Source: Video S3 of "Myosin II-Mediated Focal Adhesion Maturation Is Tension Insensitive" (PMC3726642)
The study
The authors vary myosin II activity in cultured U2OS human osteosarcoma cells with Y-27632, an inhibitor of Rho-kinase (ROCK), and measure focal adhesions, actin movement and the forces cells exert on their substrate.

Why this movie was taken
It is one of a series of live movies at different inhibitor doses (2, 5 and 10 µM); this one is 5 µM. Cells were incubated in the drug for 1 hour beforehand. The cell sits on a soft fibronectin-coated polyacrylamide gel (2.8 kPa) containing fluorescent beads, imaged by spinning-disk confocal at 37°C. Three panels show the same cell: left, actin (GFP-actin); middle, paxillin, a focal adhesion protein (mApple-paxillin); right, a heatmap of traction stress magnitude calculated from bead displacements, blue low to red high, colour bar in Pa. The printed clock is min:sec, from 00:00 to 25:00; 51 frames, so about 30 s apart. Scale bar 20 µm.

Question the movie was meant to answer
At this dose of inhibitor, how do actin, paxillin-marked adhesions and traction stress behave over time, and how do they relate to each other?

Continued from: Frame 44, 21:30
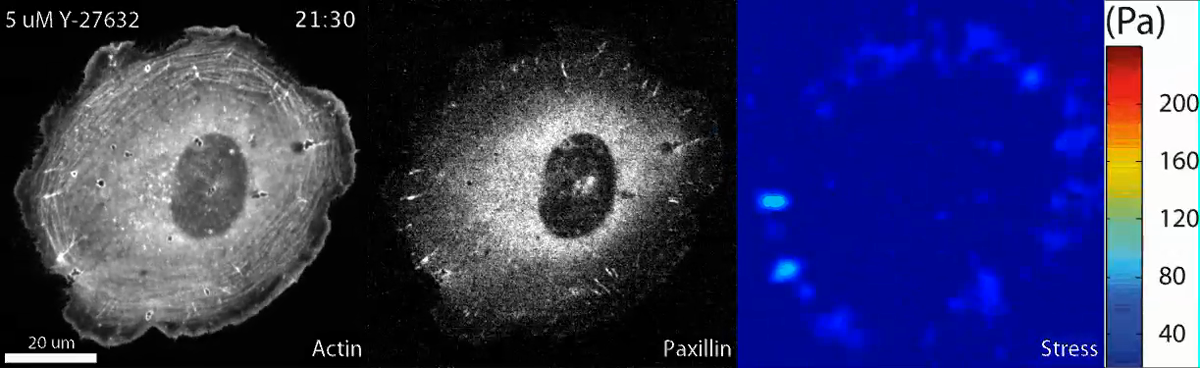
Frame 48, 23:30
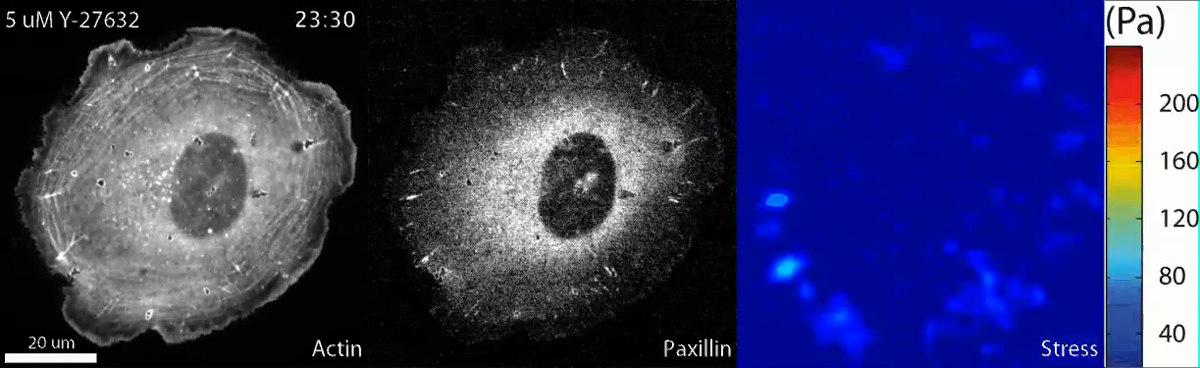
The cell's measured pull drops to its lowest at 22:00 and then recovers mainly at the lower lobes. At 22:00 the longest adhesion dips to about 67 Pa, and weak spots show in the interior, so noise contributes. Stress among the short adhesions near the lower right lobe widens and rises to about 60 Pa at 22:30, eases at 23:00 and returns by 23:30. The lower left lobe rises to about 70 Pa at 22:30 and largely keeps it, while the upper-margin arc breaks into faint patches and the right-hand side fades.

Both lower lobes have anchors to pull on. Short radial paxillin streaks lie near the lower right lobe, and faint ones in the lower left lobe are now more distinct than at the start. Tension on flowing actin there may be favouring them, though a bead-alignment error remains possible because opposite margins change together.

The two best-coupled adhesions exchange rank: the neighbour slips from about 85 to 71 Pa, while the longest regains about 86 Pa. These load changes need no visible rebuilding.

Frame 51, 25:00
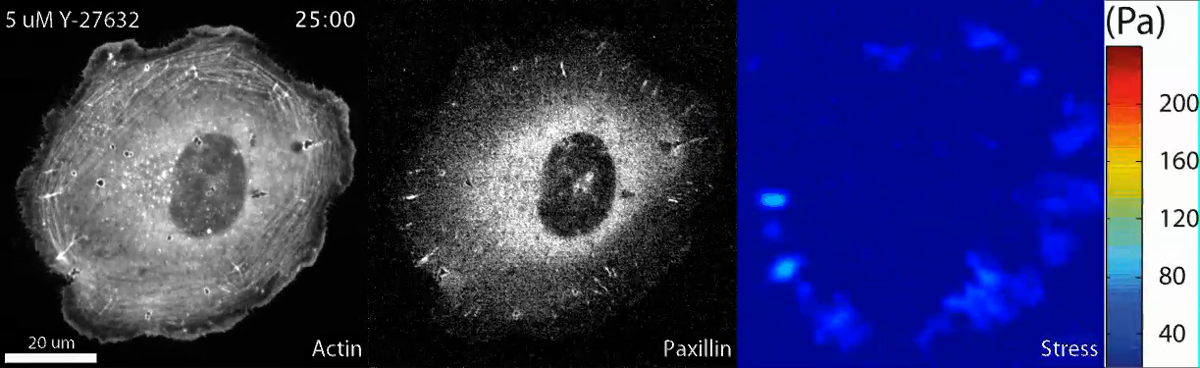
The cell ends the movie still holding low tension on a ring of small adhesions, but not quite as it began. The longest adhesion stays near 82 Pa, well below the 110 to 120 Pa it carried in the first minutes, while its neighbour rises from about 71 to 87 Pa by 24:30 and ends near 82. Weak traction widens along the right side only at 25:00, to roughly 50 Pa, after being faint at 24:00. The paxillin streaks there do not visibly grow, so either anchored actin is briefly tensed or the reconstruction varies. Both lower lobes stay loaded while some upper-margin stress returns.

The longest streak has lost nearly 2 µm from its outer end and about a fifth of its paxillin, its neighbour has gained about a third, and the short streaks of the lower lobes are stronger. The arcs have flowed inward by about 2 to 4 µm in all and are now moving at about 0.05 to 0.1 µm/min.

Over 25 minutes at this dose, most adhesions outlast large fluctuations in load on a slowly flowing actin network; paxillin appearance does not predict moment-to-moment traction.

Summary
After an hour in 5 µM Y-27632 this cell stays spread, with fine actin arcs but few thick stress fibres, and pulls weakly through a peripheral ring of paxillin-marked adhesions. The arcs are not still: they flow inward throughout, at about 0.1–0.2 µm/min early and 0.05–0.1 µm/min late, while debris on the gel stays fixed. Residual myosin II or polymerisation at the edge could drive this. In other work, weak force from retrograde actin flow, without myosin II-driven contraction, is described as enough to maintain adhesions (PMC4714978).

The longest adhesion mostly bears 110–120 Pa early, peaks near 135 Pa at 05:00, then falls to 80–90 Pa by 09:00 and stays mostly there. Its neighbour fluctuates around 60–90 Pa, apart from one frame near 110 Pa at 05:30. Summed traction drops by about half between 06:30 and 08:00, partly recovers from 15:30 to 21:00, then falls again. Weaker sites come and go, partly through measurement noise, and the interior stays nearly unloaded.

The edge is active: the lower margin fills in by about 11:00, the upper left margin draws back by up to 6 µm by 13:00 and later partly recovers, and a new upper right lamella forms at 15:00–19:30.

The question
Partly. At this dose actin keeps arcs, inward flow and an active edge; most recognisable adhesions persist; and traction stays low, fluctuating without disappearing or lastingly regaining its early level. The strongest traction recurs at paxillin streaks where actin bundles end, so the three coincide in space. They are only loosely coupled in time. The longest adhesion's load falls by 09:00, and its paxillin starts to decline only around 10:30, losing about a fifth; the neighbour gains about a third of its paxillin with no lasting rise in load. Short-term load changes have no matching paxillin change, and many are near the noise.

This movie has no pre-drug period or control, but its companions put it in a series: the single untreated and 2 µM cells reach about 230 Pa or the top of the same scale, and the 10 µM cell stays mostly below 90 Pa. With one cell per dose this shows a consistent order, not a measured dose response.

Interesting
1. Protrusion and pull are not tied together. Traction stays low under the lower right margin as it advances 4–5 µm from 06:30, whereas it rises beside the upper right lamella as that spreads from 15:00. The shape changes are clear; the reason for the difference is a guess, perhaps how well flowing actin engages adhesions already there. Edge tracking and traction mapping with Arp2/3 inhibition would test it.

2. The longest adhesion shortens by nearly 2 µm from its outer end, after its load has fallen, yet still bears about 80 Pa. Reduced tension may slowly trim it; elsewhere partial myosin inhibition makes adhesions shrink gradually (PMC12386929). The cytoplasmic paxillin haze hardly changes, so bleaching or focus is an unlikely cause. I am fairly sure of the shrinkage and its order after the load drop, less of the cause. A talin tension sensor imaged with myosin light chain would help.

3. Bright actin puncta are visible around the nucleus, distinct at 25:00, without sustained traction. They could be endocytic actin, ventral actin clusters or reporter aggregates. Confidence in their identity is low. Z-stacks with clathrin and cortactin markers, plus phalloidin staining, could distinguish these.

